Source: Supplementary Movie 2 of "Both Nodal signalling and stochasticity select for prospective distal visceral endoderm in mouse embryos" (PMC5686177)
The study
The authors use reporter transgenes, live imaging, mRNA injection, gene deletion and laser ablation in mouse embryos around implantation to ask how the cells that will form the distal visceral endoderm, a tissue involved in setting the anterior-posterior axis, are chosen.

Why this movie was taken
It is the drug-treated counterpart of a movie of the same two reporters without inhibitor. One embryo, recovered at embryonic day 3.2, is cultured with 10 µM SB431542, a Nodal signalling inhibitor. A7-Venus (green) has seven copies of a Foxh1-binding sequence and reports Nodal-Foxh1 signalling; the Lefty1(Cherry) BAC transgene (magenta) reports Lefty1 expression. Top left: bright field, tinted green, with clock (h:min); top right: A7-Venus; bottom left: Lefty1(Cherry); bottom right: marked only "z-stack", probably the two fluorescence channels merged. Spinning-disc confocal, 20× objective, optical sections 3 µm apart, one time point every 15 min, 00:00 to 23:15. No scale bar.

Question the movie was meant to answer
How do the Venus and Cherry signals behave over about a day of culture with the inhibitor?

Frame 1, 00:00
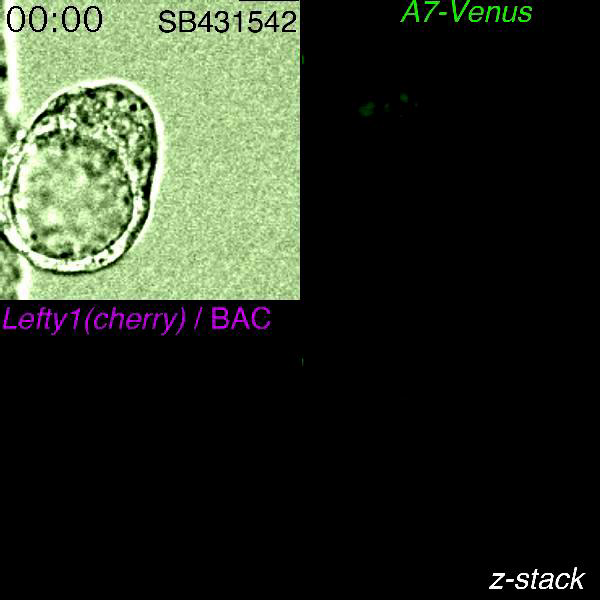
The embryo is a blastocyst: a thin trophectoderm wall surrounds a large fluid-filled cavity, and the inner cell mass is packed against one pole as a thick, granular cap. In mouse embryos generally, the inner cell mass sorts over the next day into epiblast and primitive endoderm, and the latter gives rise to the visceral endoderm, including its distal part (DVE).

Nodal normally acts through the receptor kinases Alk4 and Alk7, which phosphorylate Smad2/3. With Smad4 and Foxh1, these switch on targets including Lefty1, a secreted antagonist that feeds back on Nodal. SB431542 blocks these kinases (and Alk5), so the experiment asks whether Foxh1-dependent transcription and Lefty1 expression can start or persist without receptor signalling.

At this point the cavity is expanded and the embryo looks intact. A7-Venus is barely detectable, in a few small patches that map to the inner cell mass pole, while Lefty1(Cherry) shows no visible signal. The faint Venus probably reflects Nodal signalling before the inhibitor took effect, since fluorescent protein outlasts its transcription, though incomplete inhibition or autofluorescence could also explain it. Absent Cherry means Lefty1 reporter expression has not reached detectable levels; it cannot yet be credited to the drug, because Lefty1 may simply not have started.

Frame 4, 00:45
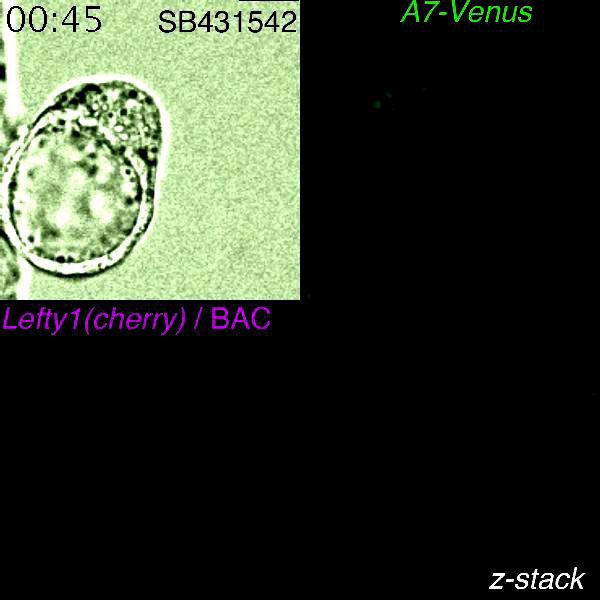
The inner cell mass shows no sign of starting Nodal-Foxh1 transcription under the inhibitor: its few weak A7-Venus patches persist for about half an hour, then fade to specks by 00:45, and Lefty1(Cherry) remains undetectable. Receptor block should let phosphorylated Smad2/3 fall within an hour or so, stopping new Venus transcription. Venus protein is usually stable for many hours, however, so this loss is rather quick for shutdown of synthesis alone. Bleaching of a weak signal or of autofluorescence, or cells shifting in depth, could contribute; the earlier idea of leftover Venus is therefore possible but not established.

The embryo itself appears healthy. Its cavity stays inflated and perhaps enlarges slightly, while the inner cell mass now looks like a more compact cap, reaching less far along the wall. In blastocysts, trophectoderm ion pumping draws water inward and sustains this pressure, which probably continues here, although slight rotation could also alter the cap's profile.

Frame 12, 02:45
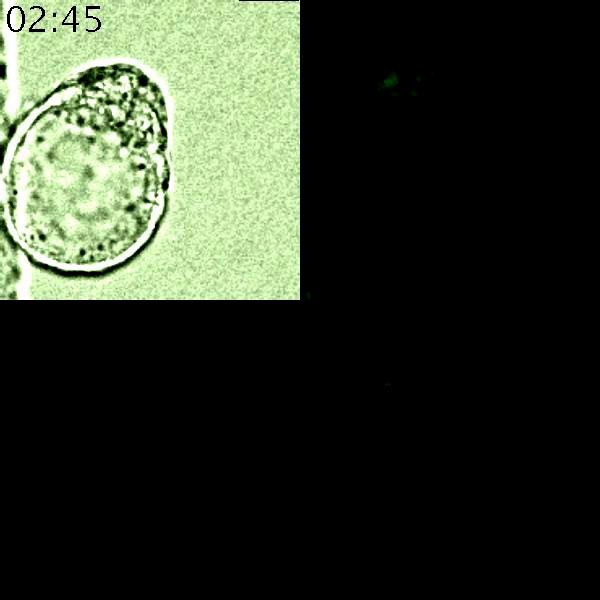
The blastocyst keeps expanding under the inhibitor. Its cavity widens toward the flank below the inner cell mass, the trophectoderm there is drawn thinner, and the whole embryo lengthens slightly. This fits continued ion-driven water entry stretching the wall, and it indicates that SB431542 has not grossly harmed the embryo.

In the inner cell mass, weak A7-Venus nearly disappears by 01:00–01:30, then returns from 02:00 as a few patches, with one somewhat brighter by 02:30–02:45; its total recovers to roughly two-thirds of the starting level. The earlier fade therefore was not a lasting shutdown, and bleaching or decay of leftover Venus cannot explain it alone. Venus made from earlier transcripts may still be maturing, or a few cells may retain some Foxh1-dependent transcription because the block is incomplete. Cells shifting relative to the optical sections, or autofluorescence, remain possible at this low level.

Lefty1(Cherry) shows no signal in the embryo. A single very bright dot at 01:30 lies in the medium just outside the cap and is gone 15 minutes later, so it is not reporter expression.

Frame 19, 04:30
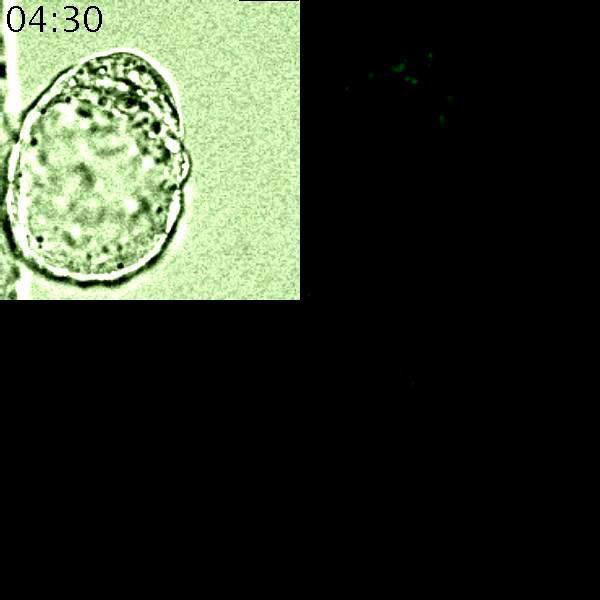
The blastocyst keeps inflating under the inhibitor, lengthening by roughly a tenth, while the inner cell mass flattens from a thick cap into a shallower crescent that runs further down one flank. Continued fluid entry probably spreads it against the wall, although a slight turn of the embryo could add to the change.

On that flank, just beyond the inner cell mass, the wall pushes out a rounded bulge, first clear at 03:15, larger by 04:00 and still present at 04:30. It could be a trophectoderm cell bulging under cavity pressure or the start of herniation through a weak point in the zona, if one is present. Mitotic rounding is less likely, since it would usually resolve within about an hour.

A7-Venus remains weak and flickering. It is in more scattered specks by 04:30, some toward the flank, but shows no convincing rise. Lefty1(Cherry) stays undetectable. Foxh1-dependent transcription therefore shows no sign of building up, though without the untreated embryo this cannot be credited to the drug.

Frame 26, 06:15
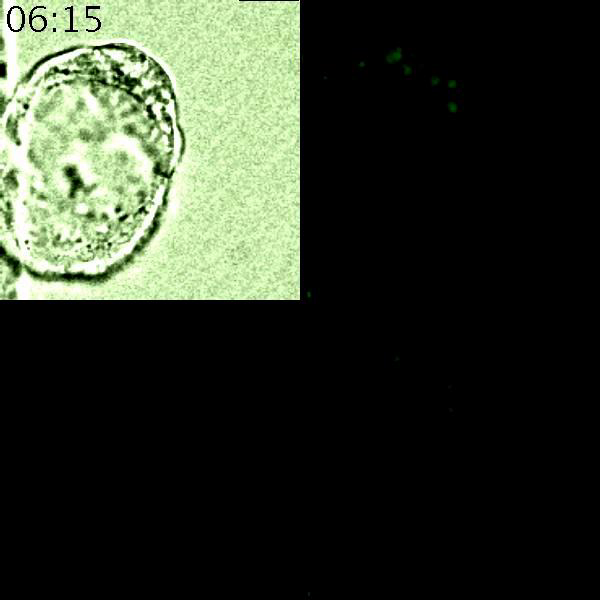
Inner cell mass cells now hold A7-Venus more steadily: the total signal roughly doubles between 04:30 and 06:15. Patches along the flank strengthen by about 05:00–05:30, the patch at the top of the cap grows, and by 06:15 there are about six rounded spots following the crescent. Because they persist through successive time points, this is a rise rather than the earlier flicker. Incomplete receptor block, with some Foxh1-dependent transcription continuing, is a plausible cause, as is maturing Venus made earlier. Flattening of the inner cell mass into better view, or autofluorescence, could also contribute. Lefty1(Cherry) remains undetectable, so any residual signalling has not produced visible Lefty1 reporter expression.

The inner cell mass has thinned further, with a smoother cavity-facing edge by 05:30–06:00, probably pressed by cavity fluid, although the embryo also turns slightly by 06:15. A dark spot appears over the cavity at 05:30 and by 06:15 is a compact, irregular body. It could be debris or a dying cell on the inner or outer face of the trophectoderm, or a meeting point of cells seen face-on. The wall bulge broadens and flattens rather than protruding further, which weakens the herniation idea and better fits a trophectoderm cell being stretched back into the wall.

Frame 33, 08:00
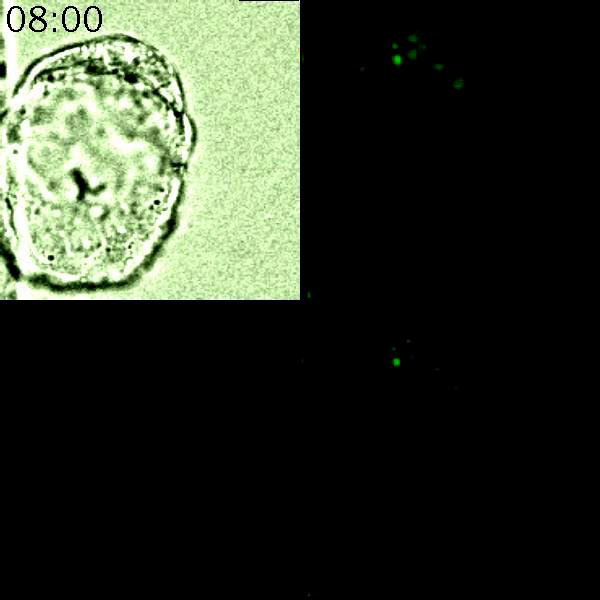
A7-Venus keeps rising in the inner cell mass, first broadly and then mainly at one site. Until 07:00 several sites strengthen, including the top of the cap and the flank, lifting the total by nearly half since 06:15. The flank and intermediate sites then hold or dim a little, while one patch in the deeper half of the cap brightens further, tightens into a compact spot from about 07:30, and is clearly the strongest by 08:00. Its total light more than doubles from 06:15, so Venus is being added or brought into view, not merely concentrated. The cell may be escaping the block and transcribing through Foxh1. Yet the spot is only about 4% of the embryo's width, small for a whole cell, so a rounding or dying cell, with autofluorescence, remains possible; cell death is common in the inner cell mass at this stage. Lefty1(Cherry) stays undetectable, so even here no visible Lefty1 reporter expression accompanies Venus.

The blastocyst is still inflating, by several percent in length and width, and its inner cell mass thins along the flank, consistent with continued fluid pumping. The dark body over the cavity puts out short arms by 07:15. The wall bulge protrudes again by 08:00, so the earlier view that it was being stretched back into the wall no longer holds; pressure-driven bulging or early herniation remains open.

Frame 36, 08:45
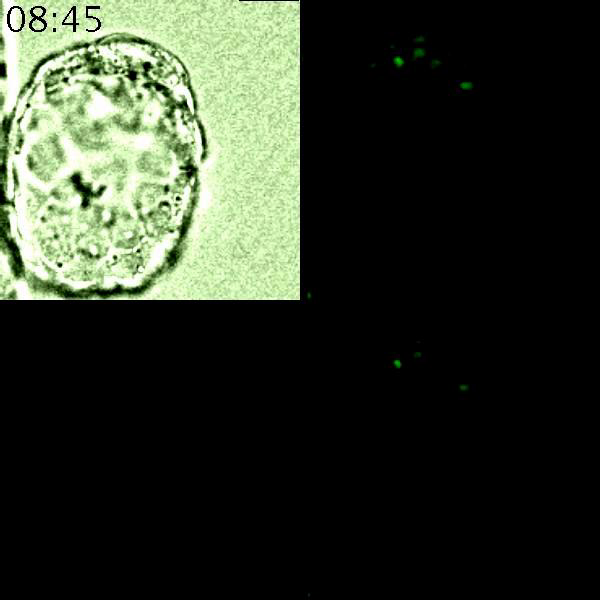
A7-Venus in the inner cell mass reaches its highest total so far at 08:15, more than three times the starting level, then eases back by 08:45. The compact spot in the deeper half of the cap brightens once more at 08:15 before dimming by about a fifth. The patch at the flank end of the crescent nearly doubles at 08:15 and stays brighter through 08:45, moving outward with the wall, and one patch between them also strengthens while the rest stay weak. Reporter activity thus remains confined to a few scattered sites, as would be expected if the receptor block leaks unevenly or cells carry different amounts of earlier Venus. The flank patch had dimmed before, so a change in depth could also explain its recovery. The first spot has not visibly fragmented, but its shrinkage leaves cell death possible. Lefty1(Cherry) remains undetectable at every site.

The blastocyst shifts and widens slightly, consistent with continued inflation plus some turning. Its flank bulge flattens again into a low step, so it has alternated rather than progressed, which argues against steady herniation.

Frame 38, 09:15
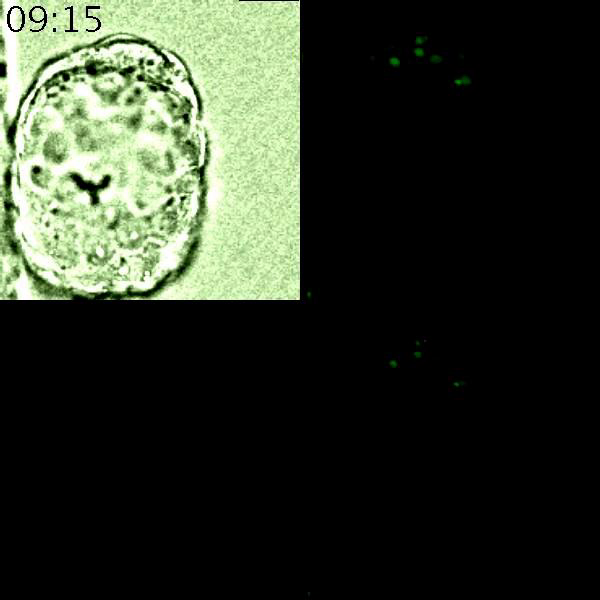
A trophectoderm cell in the cavity wall opposite the bulged flank may have divided. It is a broad, rounded profile at 08:45, elongates around two darker regions at 09:00, and is replaced by two separate bodies by 09:15. That timing suits cytokinesis, but no chromosomes are labelled and the embryo shifts slightly, so two neighbouring cells coming into focus is also possible. If it is a division, proliferation continues under the inhibitor.

In the inner cell mass, A7-Venus redistributes without a general rise. The spot near the cavity edge dims further, two near the top of the cap become a little clearer, and the flank patch resolves into a small bright dot beside a broader, dimmer part. This split could reflect a condensing or fragmenting cell, a division, or two overlapping cells moving apart. Lefty1(Cherry) remains undetectable. The flank bulge has smoothed into the wall, further weakening steady herniation.

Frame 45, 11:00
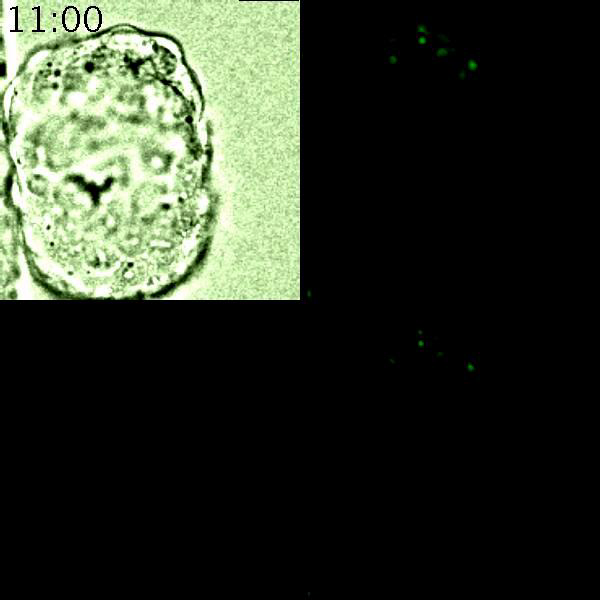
Around the inner cell mass, the blastocyst is expanding and reshaping. The embryo lengthens by about 4%, and from 10:00 the wall over the cap and its flank end pushes out in rounded lobes, with a dark curved boundary beneath. Cavity pressure probably stretches this wall, although the embryo also shifts through focus.

The A7-Venus sites at the top of the cap and along the flank move outward with the wall, while the one near the cavity edge barely moves and dims. At the flank, the small bright dot fades after 09:45 and separates from its broader neighbour, which becomes the brightest site by 11:00. This favours two cells moving apart and weakens the fragmentation idea, though sister cells remain possible. One spot near the top also sharpens.

Venus therefore persists or strengthens in individual cells without spreading, consistent with patchy residual Foxh1-dependent transcription, although changing depth could mimic it. Lefty1(Cherry) remains undetectable, so these cells still show no visible Lefty1 reporter response.

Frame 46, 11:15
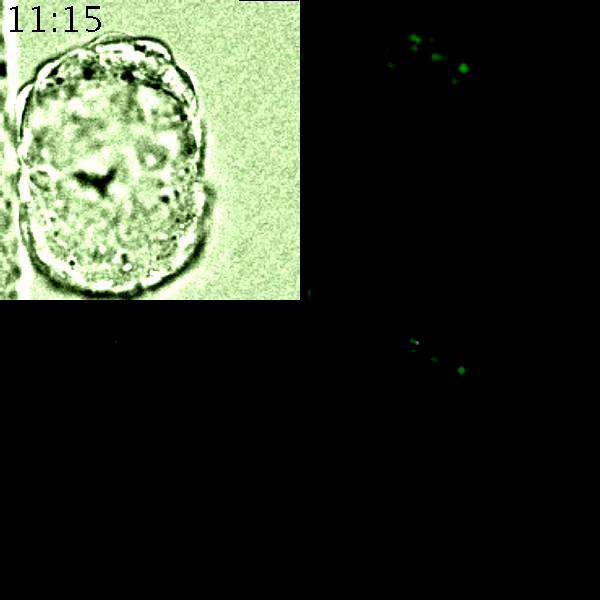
The blastocyst partly deflates within 15 minutes, reversing some of its recent expansion: it becomes roughly a tenth narrower and a few percent shorter, mainly as the wall draws in over the inner cell mass and along the sides. In cultured blastocysts, such contractions are common when fluid leaks through briefly opened trophectoderm junctions, sometimes during cell division; that is probably the cause here, although a turn or focus change could contribute. Thin outer lobes now stand off from the darker inner boundary on both sides of the cap, as if deeper tissue had retracted more than its covering.

The A7-Venus cells move inward together, as expected if the inner cell mass is carried with the contracting wall. The flank cell stays brightest, while the two spots near the top exchange prominence, so there is no overall rise.

A faint Lefty1(Cherry) dot now coincides with Venus near the top. It could be first reporter expression, but equally noise or autofluorescence in both channels; it must persist before it counts as Lefty1 activation.

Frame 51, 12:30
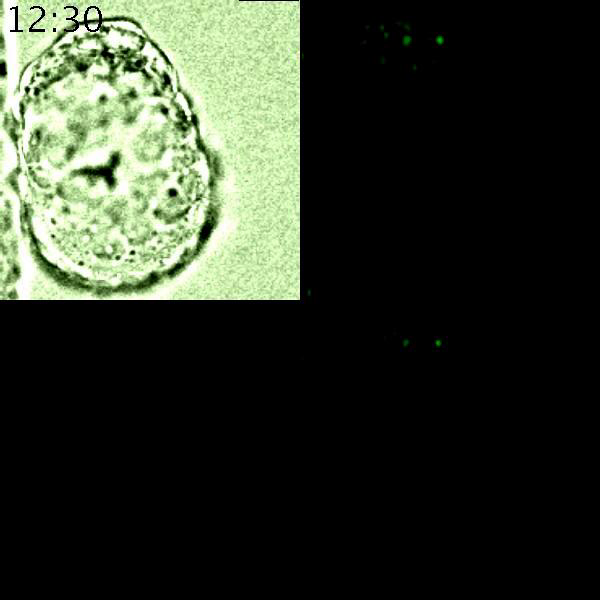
The blastocyst recovers some of the volume it lost: it lengthens by about 3–4% and widens slightly, and the lobed wall over the inner cell mass draws up into a smoother, tapering dome. This fits resealed trophectoderm junctions and continued fluid pumping, so the partial collapse was not lasting damage.

The embryo also turns by roughly 10–15°, mostly after 11:45. The Venus sites, the flank bump and a ring-like interior structure all swing together, so the flank cell's shift toward the top is not migration.

Total A7-Venus falls by nearly half between 11:30 and 12:00 and stays at the lower level. The flank cell remains brightest after peaking at 11:45, the site beside it dips and then becomes a clear second by 12:30, and the pair near the top weakens to specks. Because the drop coincides with the turn and takes only half an hour, cells moving out of good view explain it more easily than loss of stable Venus; falling residual Foxh1-dependent transcription could add to it.

The Lefty1(Cherry) dot is gone by 11:30. A faint streak in the merged view at 11:45 also vanishes, so Lefty1 activation is not supported.

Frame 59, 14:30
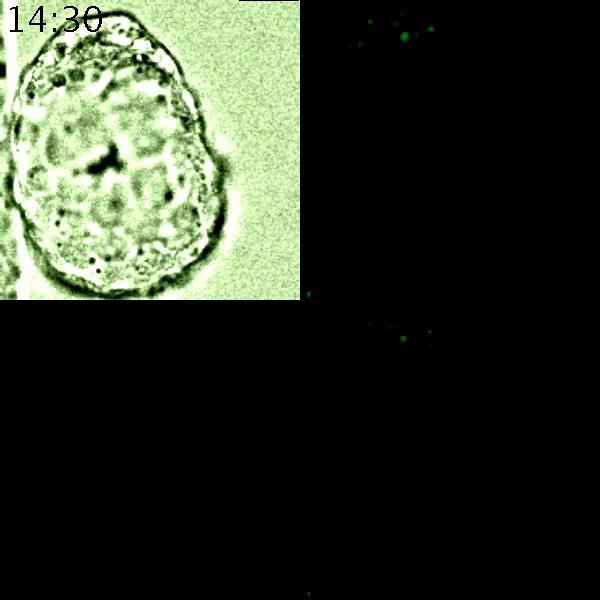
The blastocyst has re-expanded well under the inhibitor, widening by roughly a tenth and lengthening by about 4%, with the flank bump pushed out again by 14:15. Continued fluid pumping through a resealed trophectoderm probably drives this. Cell outlines sharpen around the dark three-pronged body; these are probably trophectoderm cells seen face-on as the wall stretches or shifts through focus. The body's longest arm shortens after 13:45 while its total area hardly changes. A gap between cells would be expected to widen as the wall stretches, so this fits a solid object changing shape or tilt somewhat better.

A7-Venus does not spread, and its total is no higher than at 12:30. The two leading cells near the apex draw slightly closer together; the former brightest one, nearer the flank, dims, leaving its neighbour dominant by 14:30, while the others stay as specks. Such an exchange fits uneven residual Foxh1-dependent transcription or changing depth, but not rising pathway activity.

A bright Lefty1(Cherry) dot at 13:15 lies outside the embryo and is gone by 13:30, so it is not reporter expression. A very faint streak in the merged view at 14:30 lies over the cap, but like the one at 11:45 it needs to persist to count.

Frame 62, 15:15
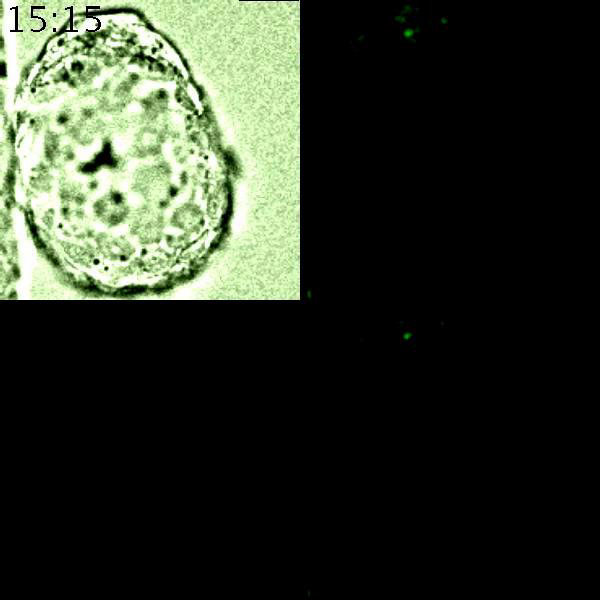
The blastocyst holds its re-expanded state and widens by a further few percent, mainly as the flank wall moves outward, so fluid pumping probably continues with no new collapse. The flank bump flattens at 14:45 and is back by 15:00, repeating its earlier alternation. The dark three-pronged body among the face-on cells keeps its size as the wall stretches. A rounded body with a dark spot becomes distinct beside it by 15:00; a trophectoderm cell rounding up or simply coming into focus would look alike.

The leading A7-Venus cell stays dominant throughout, making its turnaround more than momentary flicker. Its dimmer neighbour moves away toward the flank, their separation growing by over a third from 14:45 to 15:15, probably drawn along with the stretching wall. Specks near the apex are clearer at 15:15, but others fade. Patchy residual signalling still fits better than a tissue-wide rise. The faint Lefty1(Cherry) streak is gone by 14:45, so Lefty1 activation remains unsupported.

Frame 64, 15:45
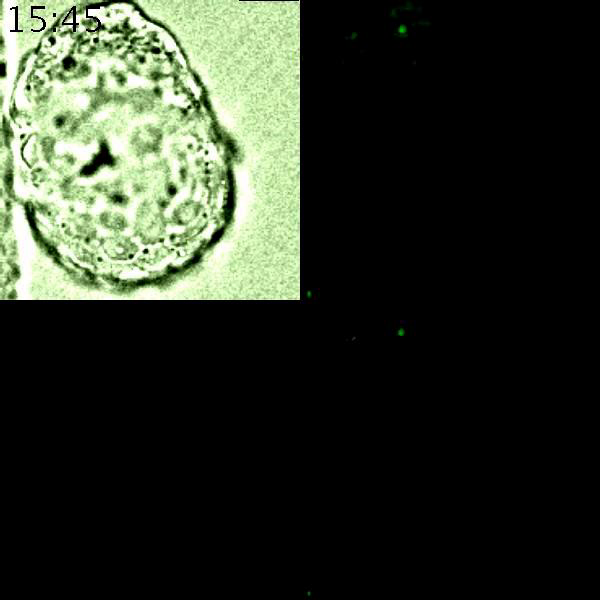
The trophectoderm on the flank opposite the bump pushes outward. A clear, lens-shaped profile beneath it, bounded by a thin curved line, starts at 15:30 and enlarges by 15:45. It could be fluid collecting in a pocket of the wall or a swollen cell, though a wall fold coming into focus would look similar. The dark three-pronged body stays put while both poles shift slightly toward the inner cell mass side, suggesting the embryo tilts or rolls a little rather than inflating evenly. The rounded body beside it separates from its dark spot and looks smaller, weakening the idea of a single cell rounding up.

The leading A7-Venus cell moves with the cap and stays dominant. Its dimmer neighbour disappears by 15:45, while a patch on the other side strengthens, so reporter activity still does not spread. The merged view shows a faint mark near that patch at 15:30 and 15:45, but the separate Lefty1(Cherry) view stays blank, so Lefty1 activation remains unsupported.

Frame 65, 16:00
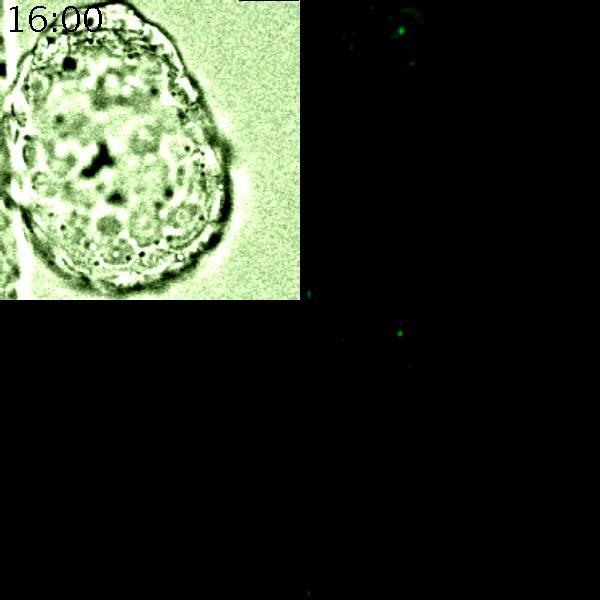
The trophectoderm opposite the flank bump continues to press outward, but the clear lens-shaped profile beneath it does not keep growing. By 16:00 it is replaced by irregular clear gaps spread further along the wall. That weakens the idea of a steadily filling fluid pocket or swelling cell, and better fits a wall fold, spaces between layers passing through focus, or wall layers coming apart. The wall on the bump side draws in slightly while the dark three-pronged body barely moves, so the embryo is probably tilting or reshaping rather than gaining much volume.

The same A7-Venus cell still dominates. Its dimmer flank neighbour remains out of sight; instead a different faint spot brightens well below the leading cell, toward the cavity, where a barely visible speck lay before, and the patch on the other side weakens. Venus therefore still shows no spread through the inner cell mass. A faint Cherry-coloured fringe lies beside the leading cell in the merged view, as it did more weakly at 15:45, but the separate Lefty1(Cherry) view is blank; similar colour fringes have edged bright spots before, so it does not establish Lefty1 activation.

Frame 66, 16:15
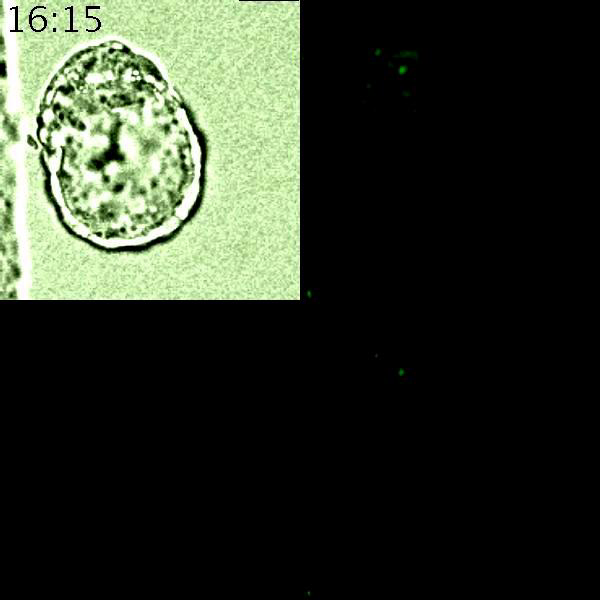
The blastocyst collapses abruptly, far more than at 11:15. Its length and width each fall by about a quarter in 15 minutes, which would mean losing more than half its volume if depth shrinks similarly. The neighbouring structure beside it keeps its position and size, so this is not a focus artefact. Cavity fluid probably escaped through opened trophectoderm junctions or a small tear, and the wall recoiled into a thicker, more granular layer. The likely site is the flank opposite the bump: where clear gaps had spread along the wall, it is now notched and folded inward, with a small body lying just outside. No shell is left at the old outline, so a zona is probably absent, further weakening the herniation idea. The dark three-pronged body persists and does not shrink with the wall around it, which argues against a simple gap between stretched cells.

The A7-Venus sites keep their relative arrangement but draw about a fifth to a third closer, as if the stretched inner cell mass is recompacting. The leading cell still dominates, and a spot on the cap's other side becomes clearer; closer packing or a depth change could explain that without new transcription. The Cherry-coloured fringe is gone, and Lefty1(Cherry) remains undetectable. Re-expansion would show that the trophectoderm can still seal and pump.

